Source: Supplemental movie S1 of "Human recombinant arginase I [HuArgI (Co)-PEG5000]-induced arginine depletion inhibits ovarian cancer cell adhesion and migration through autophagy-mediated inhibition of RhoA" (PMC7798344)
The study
The authors treat cultured human ovarian adenocarcinoma cells with a pegylated recombinant human arginase I (hArgI), an enzyme that depletes arginine, and test its effects on cell movement and adhesion and the signalling involved.

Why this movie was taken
It belongs to the random motility assay in 2D culture. Live SKOV3 cells are filmed in phase contrast, with no fluorescent marker. There are four panels side by side, from left to right: untreated control; L-citrulline alone; hArgI; hArgI + L-citrulline. L-citrulline is a precursor from which cells can make arginine. Doses given in the methods are 100 pM hArgI and 11.4 mM L-citrulline, with treatment for 72 h before filming. Each panel is a zoomed region selected from a larger 20X field. One frame per minute for 2 h (120 frames), at 37 °C and 5% CO2, in serum. No scale bar or clock is seen in the frames.

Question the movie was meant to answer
How do individual SKOV3 cells move and change shape over 2 h in each of the four conditions, and do the conditions differ?

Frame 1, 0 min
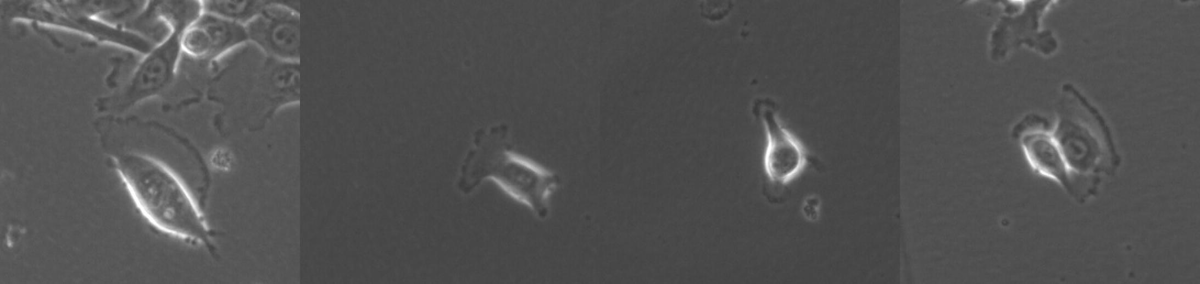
SKOV3 cells crawl by polymerising actin in a thin lamellipodium, gripping the substrate through integrin adhesions, and using myosin contraction to pull the body forward and release the rear. The experiment asks whether this cycle depends on arginine, which supplies protein synthesis, nitric oxide and polyamines. hArgI splits arginine into ornithine and urea; citrulline can restore it inside cells that have argininosuccinate synthase and lyase, so the fourth panel tests whether any defect really comes from arginine loss. Treatment has already lasted 72 h, so the cells are filmed in an adapted state, not at the onset of starvation.

The control cell is well spread and polarised: a broad, thin sheet with a dark rim fans from one long side of its spindle-shaped body, and a thin tail, probably still adherent, tapers from one end. The citrulline cell also carries a flat lamella opposite a blunt, pointed rear. The hArgI cell is more compact, its strong phase halo indicating a thick, poorly spread body with one narrow process and only a small flat margin at the other end. With both additions, a wide lamella has formed beside what looks like a second, thicker cell in contact. One frame shows shape, not motility, and one or two cells per condition cannot establish a treatment effect.

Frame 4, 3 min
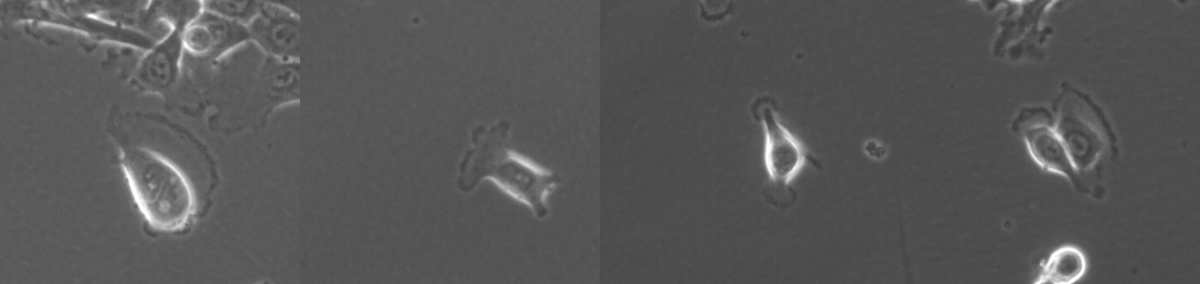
The control cell has just completed the rear-release step of crawling. Its tapered tail was pulled in within a single minute, and the pointed end became a blunt, rounded rear that then kept its shape. This speed suits adhesions giving way under myosin tension followed by recoil, and supports the earlier guess that the tail was anchored. The lamella on the flank stays spread and its edge creeps outward slightly, so protrusion continues, while the opposite tip of the body still looks attached. A neighbour draws back the process that had reached toward this lamella, perhaps through contact inhibition, though contact is not resolved.

The hArgI cell still extends actin: its small margin grows into a rounded lamella, but the body does not follow and the side spike persists. The citrulline cell barely changes. With both additions, the paired cells, each with its own nucleus, mainly reshape their edges. The bright round cell appearing nearby within one minute probably drifted in. Three minutes cannot separate the conditions.

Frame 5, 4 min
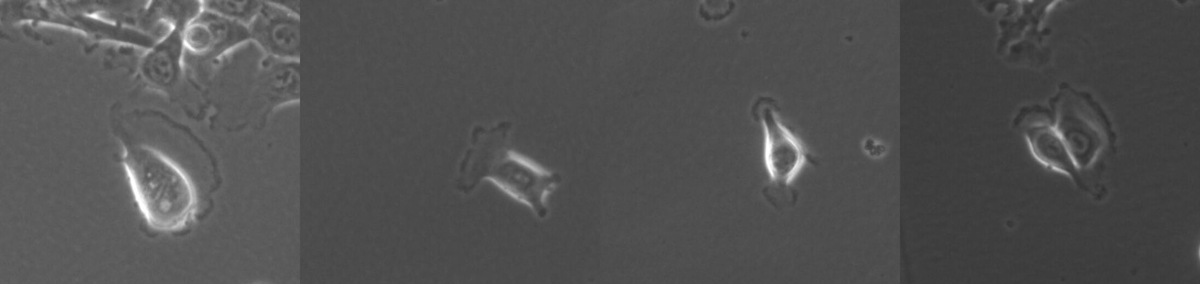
The round cell near the pair in the combined-treatment condition is not attached to the substrate. Within one minute it has gone from its place below the pair, and only a bright sliver remains at the edge of the field, several of its own diameters away. Crawling cannot cover that distance, so fluid flow probably carried it, which strengthens the earlier guess that it drifted in. It could be a dying cell or one that lost adhesion. A mitotic cell rounds up too but usually stays tethered. One passing cell says nothing about how the treatment affects adhesion.

The adherent cells hold their positions. The pair keeps its shared border and both nuclei stay in place, with only slight remodelling at the thin tail. The control, citrulline and hArgI cells keep their lamellae without visible body advance, so over this minute spread actin sheets do not mean net migration in any condition.

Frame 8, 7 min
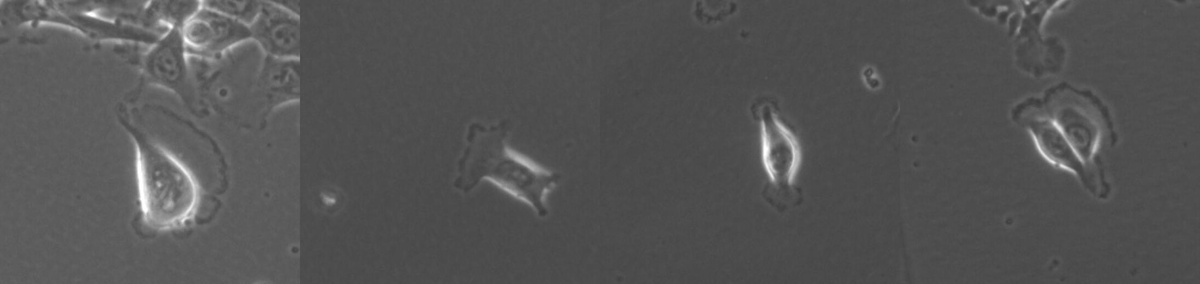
Actin-driven spreading and myosin-driven retraction are now at work in three of the four conditions, including the arginase-treated one. The control cell's lamella edges outward while the opposite flank is drawn inward. A small notch on that flank lasts until 6 min and is gone a minute later, leaving a smooth, taut edge, probably because a remaining adhesion gave way. Small lamellae also grow around its blunt rear, so protrusion is not confined to one front.

The hArgI cell withdraws its side spike, which shortens and then disappears, and its body becomes a smoother spindle. It keeps a flat lamella at one end, so arginine depletion has not abolished protrusion or retraction here, but the nucleus barely moves.

With both additions, the right-hand cell of the pair rounds out its pointed lamella and fills along the shared tail, while a neighbour unfolds a fan-shaped lamella toward the pair. The citrulline cell stays essentially unchanged, so stillness is not specific to hArgI.

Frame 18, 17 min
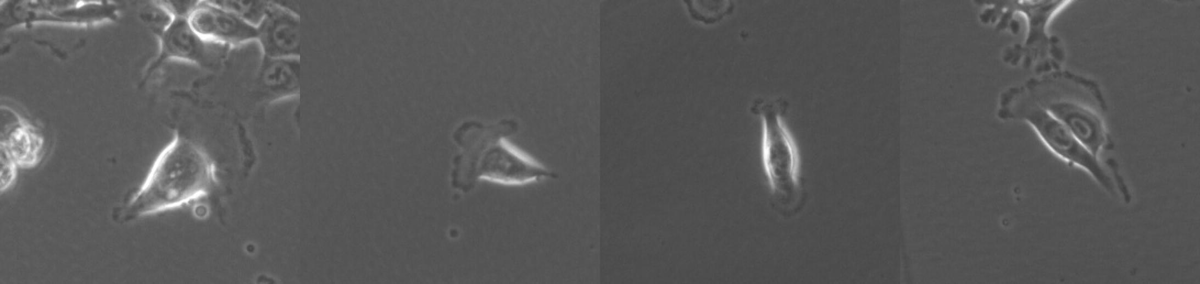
The control cell makes and then loses contact with a neighbour. By about 8 min its drawn-out upper tip meets the slender process of the nearest cluster cell, and the two form one continuous strand until 11 min. A minute later the strand has parted and each cell pulls its end back, which fits a brief contact giving way under tension, though contact repulsion could also act. The cell then changes axis: its upper tip draws in toward the body while a new process extends from the opposite side, and its broad lamella becomes ragged.

The citrulline cell starts to release its rear. Its forked rear keeps two prongs until 14 min; one then pulls in within about a minute, leaving a single pointed tail. The nucleus shifts toward the lamella, which fits myosin tension drawing the body forward as an adhesion fails.

The hArgI cell makes only small edge adjustments and its nucleus stays put, so protrusion continues without translocation. With both additions, the pair widens its front and lengthens its tail, while the neighbour's fan shrinks into ragged projections as the two edges approach, possibly through contact inhibition.

Round doublets in the hArgI field appear, shift and leave within minutes, so they are unattached and their origin is unknown.

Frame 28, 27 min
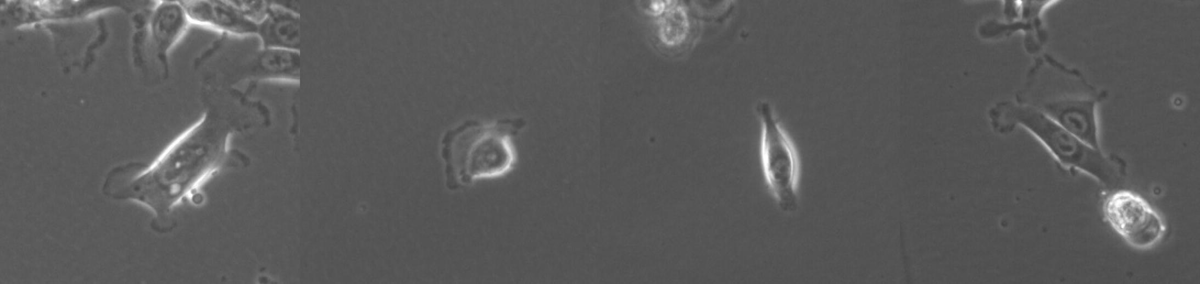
The hArgI cell now loses protrusion at both ends. Its flat lower lamella holds until about 20 min, then breaks up and is withdrawn by 24 min, while the small lobes at the other tip fold away. A narrow spindle with two blunt ends remains, its nucleus almost stationary. Retraction is outpacing actin assembly, probably while both tips stay anchored. This could reflect arginine loss or an ordinary pause.

The citrulline cell finishes its rear release: the remaining tail is still extended at 19 min, recoils within about a minute, and the rear then rounds up. Its front edges forward and the nucleus follows, a modest but real step. The control cell stretches along a new axis, with fans growing at its lower end and its upper tip moving outward.

With both additions, the two cells part their once continuous front. The left-hand cell's share shrinks to a small ruffled foot and its long tail shortens, while the right-hand cell's sheet narrows and reaches toward the neighbour, whose lamella shrinks to thick stubs; contact inhibition remains possible. Loose round cells have now crossed every condition, so they are not specific to hArgI.

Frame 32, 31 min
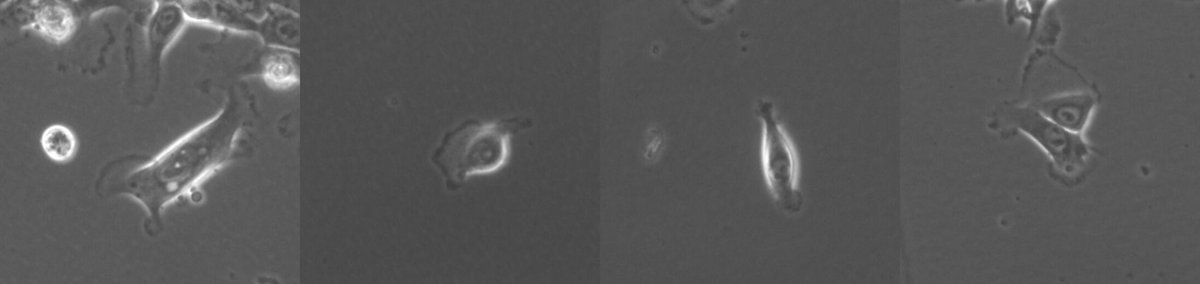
The left-hand cell of the combined-treatment pair, now the lower one, makes the clearest step, a rear release. Its tail stays anchored through 30 min while a small lamella grows beside it on the outer flank, then recoils within a minute, leaving a ruffled, rounded end. That timing fits an adhesion failing under myosin tension. Both nuclei shift away from the lost anchor and the partner's free edge tilts, so the two cells are probably coupled mechanically through their shared border.

The control cell stays stretched: its lower fan edges outward, another lower corner draws out into a process with a small lobe, and its upper tip narrows. A neighbour steadily extends a lamella into free space. The citrulline cell's front advances a little, with only a slight shift of its nucleus, and a small projection at its rear begins to lengthen.

The hArgI cell forms a small flat foot at its lower tip, so its earlier loss of protrusion was at least partly a pause; its nucleus remains in place.

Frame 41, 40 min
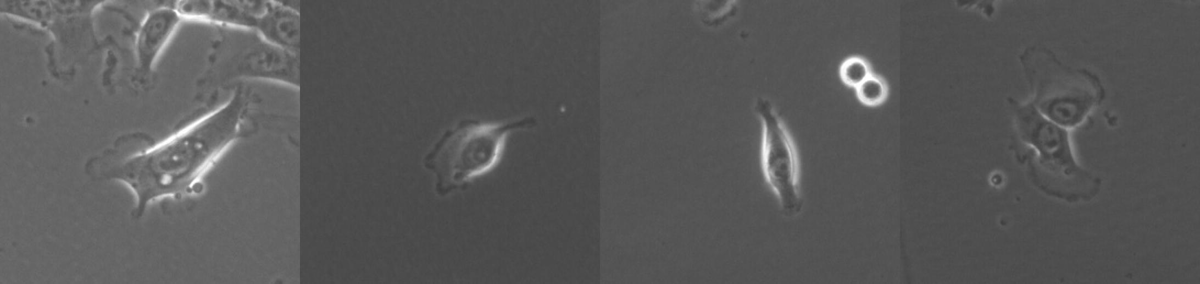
The lower cell of the combined-treatment pair turns its released end into a leading edge. The small flank lamella that had begun beside the tail wraps around the freed end by about 33 min and widens into a broad fan by 40 min. Protrusion there started before the release, so lost tension did not initiate it, but it may have let the sheet spread, probably through Rac- and Arp2/3-driven actin assembly. The cell's older lamella at its other end draws down to a pointed process. The upper cell's taut, pointed sheet rounds off by about 37 min and spreads as the neighbour withdraws. The two fans now point in opposite directions while the shared border holds and the nuclei move little, so spreading gives little net translocation.

The control cell's lower fan advances and becomes lobed, while its small corner process loses its foot and narrows; its nucleus creeps toward the cluster. The citrulline cell's front and nucleus creep forward as its rear thins into a new tail, probably anchored.

The hArgI cell keeps its spindle shape, its lower foot narrowing, with no translocation. The round, granular and ragged cells crossing the control field are loose; the ragged one is possibly dying.

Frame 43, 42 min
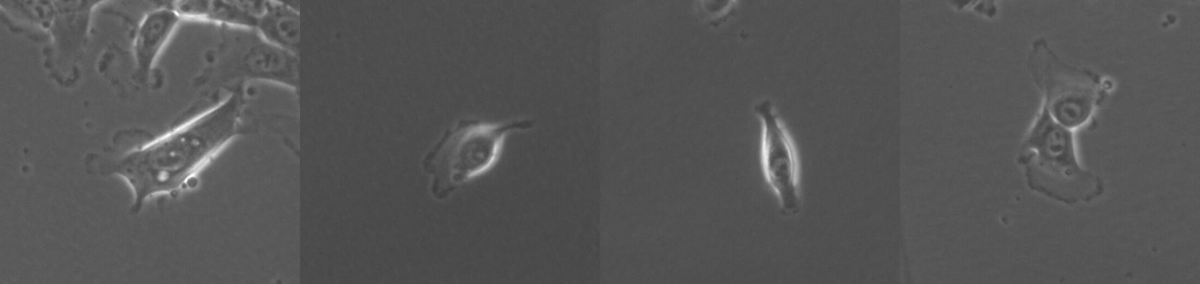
The lower cell in the combined-treatment pair releases a lateral anchor. Its pointed process beside the shared border is still extended at 41 min but is gone at 42 min, leaving that flank drawn into a taut, smooth edge. Loss in under a minute again fits an adhesion giving way under myosin tension. Both nuclei shift slightly away from the lost anchor, and the upper cell's fan narrows toward a pointed, still extended corner. This supports the idea that the two cells share tension across their border, although the upper cell could be retracting independently. The lower cell keeps its broad fan, so this release is local and does not collapse the front.

The control cell's upper tip pulls in slightly while its lower fan persists. The citrulline and hArgI cells hold their shapes and positions, with no resolvable nuclear advance; two minutes is too short to call this a treatment effect. The round doublet leaves the hArgI field within two minutes, as expected for unattached cells.

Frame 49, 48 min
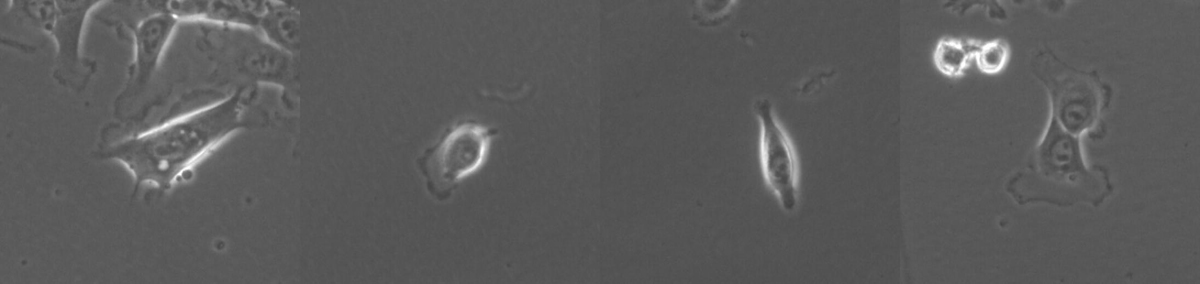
The citrulline cell completes a second rear release. The tail it had been thinning out stays extended through 47 min, though its tip has begun to creep inward, and is gone at 48 min, which supports the guess that it was anchored and failed under myosin tension. The body rounds and its halo brightens, as expected when a stretched cell recoils and thickens, while the front lamella stays spread. The cell has now shed its original forked rear and one tail built since, and these small steps add up: its nucleus has advanced about half a cell length since the start.

With both additions, the lower cell widens its fan to both sides and absorbs the small side lobe by about 46 min. The flank between the cells bows into a smooth inward arc, suggesting contractile tension between the two spread ends. The lower nucleus follows its fan a little while its partner's stays nearly still.

The control cell thins its lower corner process to a fading spike and narrows its fan, while thin lamella spreads along its upper flank, near a neighbour's advancing process, and its nucleus creeps toward that neighbour. The hArgI cell keeps its spindle shape and position. The bright doublet is again unattached.

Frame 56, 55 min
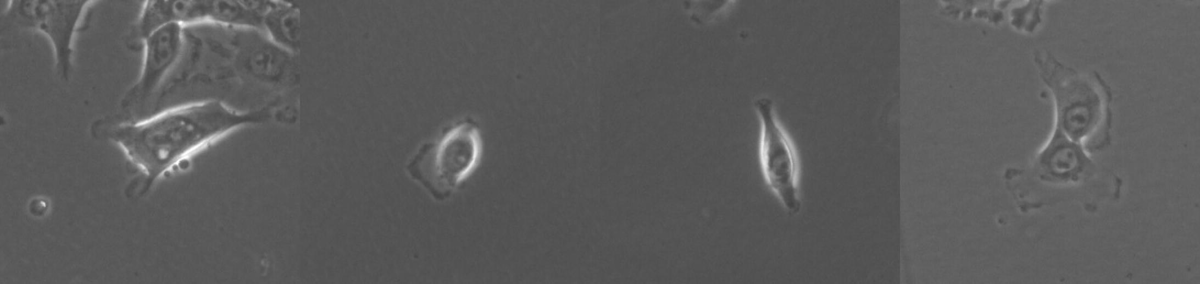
The control cell redistributes its anchors while its body creeps toward the cluster. Its old lower corner spike lets go at about 49 min and that flank pulls straight. Its upper tip lets go between 50 and 52 min, and the long flank it held under tension slackens into an arc. That corner then draws out into a thin process with a small foot toward the neighbours, the lower fan condenses to a stub, and a new footed process grows at the lower corner, leaving taut edges between the remaining tips. The nucleus advances toward the cluster by about a quarter of its diameter, so shape change here accompanies translocation.

The citrulline cell loses the last remnant of its rear and smooths it, while its lamella widens and the nucleus shifts slightly toward it, a small advance that follows tail release.

With both additions, the lower cell's fan spreads a little farther and its rim breaks into separate dark patches, probably as the sheet thins and protrusion becomes patchy; a brightness change in the last frame may exaggerate this. Its nucleus edges toward the fan, while the partner broadens its outer lamella.

The hArgI cell keeps its spindle shape and position, probably still anchored at both tips.

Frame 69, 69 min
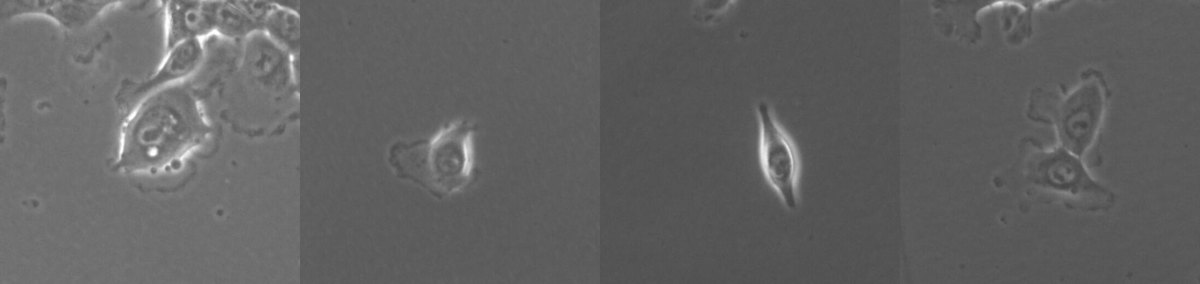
The control cell loses its long anchors. The process reaching toward its neighbours is pulled in between 60 and 62 min, the lower fan's last stub collapses over the same minutes, and the footed corner process shrinks to a point, leaving a rounder body. Adhesions giving way under myosin tension probably explain this, since the nucleus moves little as they go. New lamella then spreads along the lower flank, while a neighbour pushes a broad lamella into the space vacated, perhaps because contact had been restraining it. Another neighbour's process comes to lie along the control cell's upper flank, where the body has arrived after creeping toward the cluster.

With both additions, the upper cell shifts protrusion to its opposite flank: a lobe appears by about 61 min and broadens while the older outer lamella thins. The lower cell's fan largely withdraws, leaving a pointed corner, yet the shared border holds.

The citrulline cell lengthens its front into a narrower, lobed lamella; its nucleus follows slightly, and small projections form at its rear. The hArgI cell stays an unchanged spindle, so its protrusion is persistently low, but one cell cannot show why.

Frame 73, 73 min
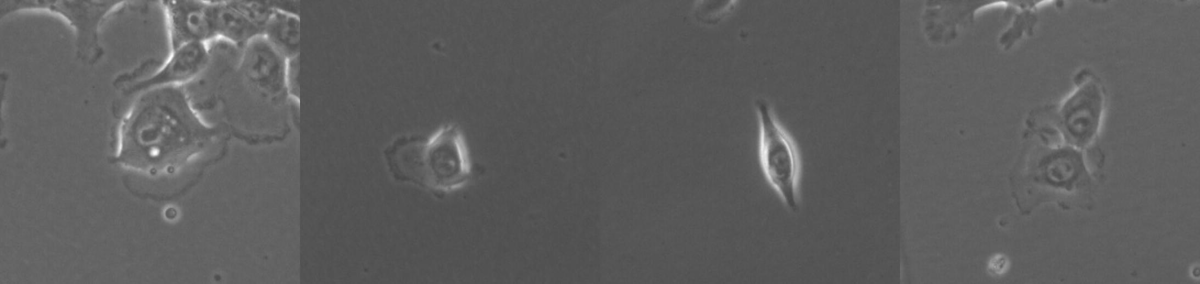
The lower cell of the combined-treatment pair swaps its protrusive side. Its pointed corner blunts from 70 min and withdraws over the next few minutes, while a thin lamella unfolds on the opposite flank, perhaps as actin-assembly machinery and membrane are redeployed. The partner's recent lobe on that same side crumples to ragged stubs as the new sheet spreads beside it, and a small lobe across the pair, next to the shared border, enlarges. The nuclei barely shift, so protrusion again outpaces translocation.

The control cell flattens: its lower lamella advances steadily and the halo behind it dims, as expected when a thick margin thins into a sheet. The slender neighbour extends a ruffled process past its upper flank.

The citrulline cell moves its rear point: the projections at one corner draw in to a nub while a small spike forms at the other corner by about 72 min. The rear is therefore being rebuilt along a new axis as well as released, and the nucleus edges frontward. The hArgI cell remains an unchanged spindle.

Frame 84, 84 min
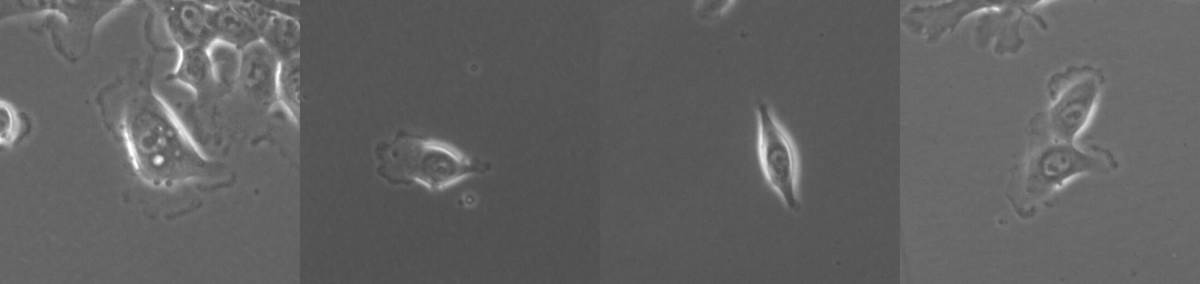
The control cell is separating from its slender neighbour. The neighbour's process, lying over the upper flank, shortens from about 79 min, is a stub by 82 min and is gone at 84 min, when a gap opens between the bodies. The control cell's facing edge has straightened into a bright, taut line, probably a contractile actomyosin edge strung between anchored corners. The cell also spreads thin lamella along its opposite flank and draws out its lower corner, while the lower sheet turns patchy. Its nucleus hardly moves, so the change is mostly shape.

The citrulline cell loses the last nub of its old rear by about 75 min and lengthens its rear corner spike into a footed tail. The tip reaches beyond the former rear, so this tail is protruded, not merely left behind, and the cell elongates with only a small nuclear advance.

With both additions, the lower cell grows a footed side process and a pointed fan, the upper cell ruffles at its tip, and their contact narrows but holds. A neighbour re-spreads its lamella.

The hArgI spindle remains unchanged.

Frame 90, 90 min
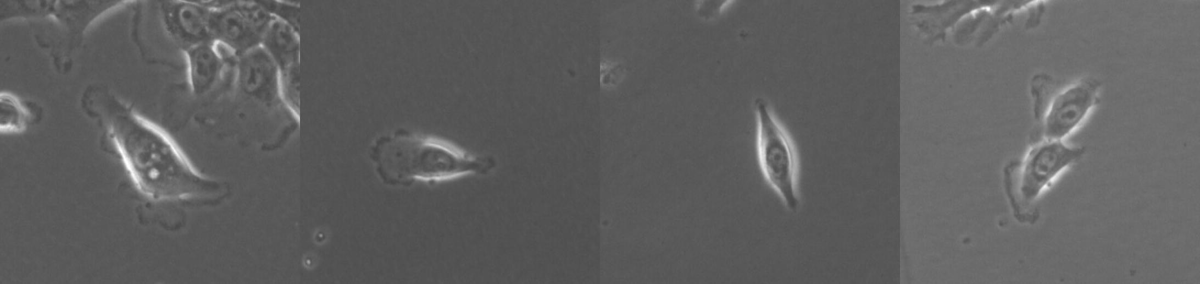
The control cell now backs away from the cluster. After creeping toward it for about an hour, the nucleus and its bright inclusions reverse and shift steadily away, by more than a third of a nuclear diameter in six minutes, as the cell stretches between its two anchored ends. Its upper flank lamella gathers into a small fan at the tip, and the lower sheet shrinks to a lobe, so the spread area is being reorganised along one axis, probably under actomyosin tension. The slender neighbour pulls its remaining stub into a straight edge by 86 min, and it and its companion close the gap between them, so the cluster tightens as the control cell leaves. Loss of contact may have freed the cell to move.

With both additions, the lower cell withdraws its footed side process to a stub while widening a sheet on the opposite flank; the partner also spreads a lobe on that side, and their contact holds. The citrulline cell releases a flank corner by 86 min and keeps its footed tail, with little advance. The hArgI spindle is unchanged.

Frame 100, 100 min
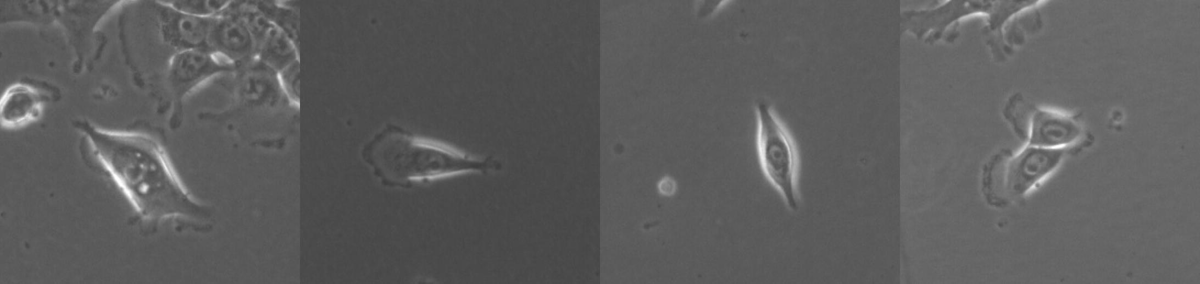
The combined-treatment pair tightens as its upper cell lets go of an outer anchor. That cell's pointed tip stays extended through 98 min and is gone at 100 min, when the body has shortened and rounded up, consistent with adhesion failure under myosin tension. Its nucleus shifts toward the partner and their narrowed contact widens into a longer border. The widening begins before the release, so the contact probably grew first, and recoil added to it. The lower cell's pointed fan rounds off while its flank lamella persists.

The control cell keeps translocating, more slowly: its nucleus and inclusions continue away from the cluster. The fan at its upper tip thins into a narrow, probably anchored tail, and new lamella pushes its upper flank into a corner from about 95 min. A cluster cell extends a process toward that flank, so separation is not final.

The citrulline cell's front edges forward while its tail foot narrows, lengthening the cell. The hArgI spindle is unchanged.

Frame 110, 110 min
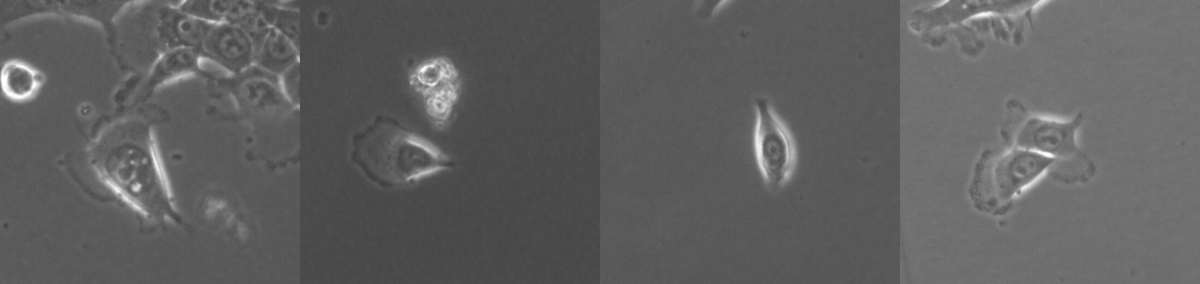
The citrulline cell completes another tail-release cycle. Its foot disappears by 105 min and the tail thins to a smooth thread, then recoils between 109 and 110 min to a short point, while the lamella stays spread. The nucleus creeps forward throughout and steps further with the recoil, as expected when myosin tension has been pulling against a weakening adhesion. An unattached clump arrives in the same interval, so flow may have helped, but the thinning came first.

The hArgI cell finally changes: its lower tip holds until about 103 min, then draws in over the next three to four minutes to a blunt end. This supports the guess that it was anchored there and shows that release still works, but more gradually than the single-minute recoils in the other conditions; the nucleus moves little and no broad lamella follows.

The control cell reverses polarity. Its upper tail pulls in as lamella spreads over that end and flank, while the opposite fan narrows to a tail. The new front faces the cluster's extending process, so renewed contact is possible.

With both additions, lamella unfolds beside the shared border, the lower cell's sheet widens, and the pair stays together.

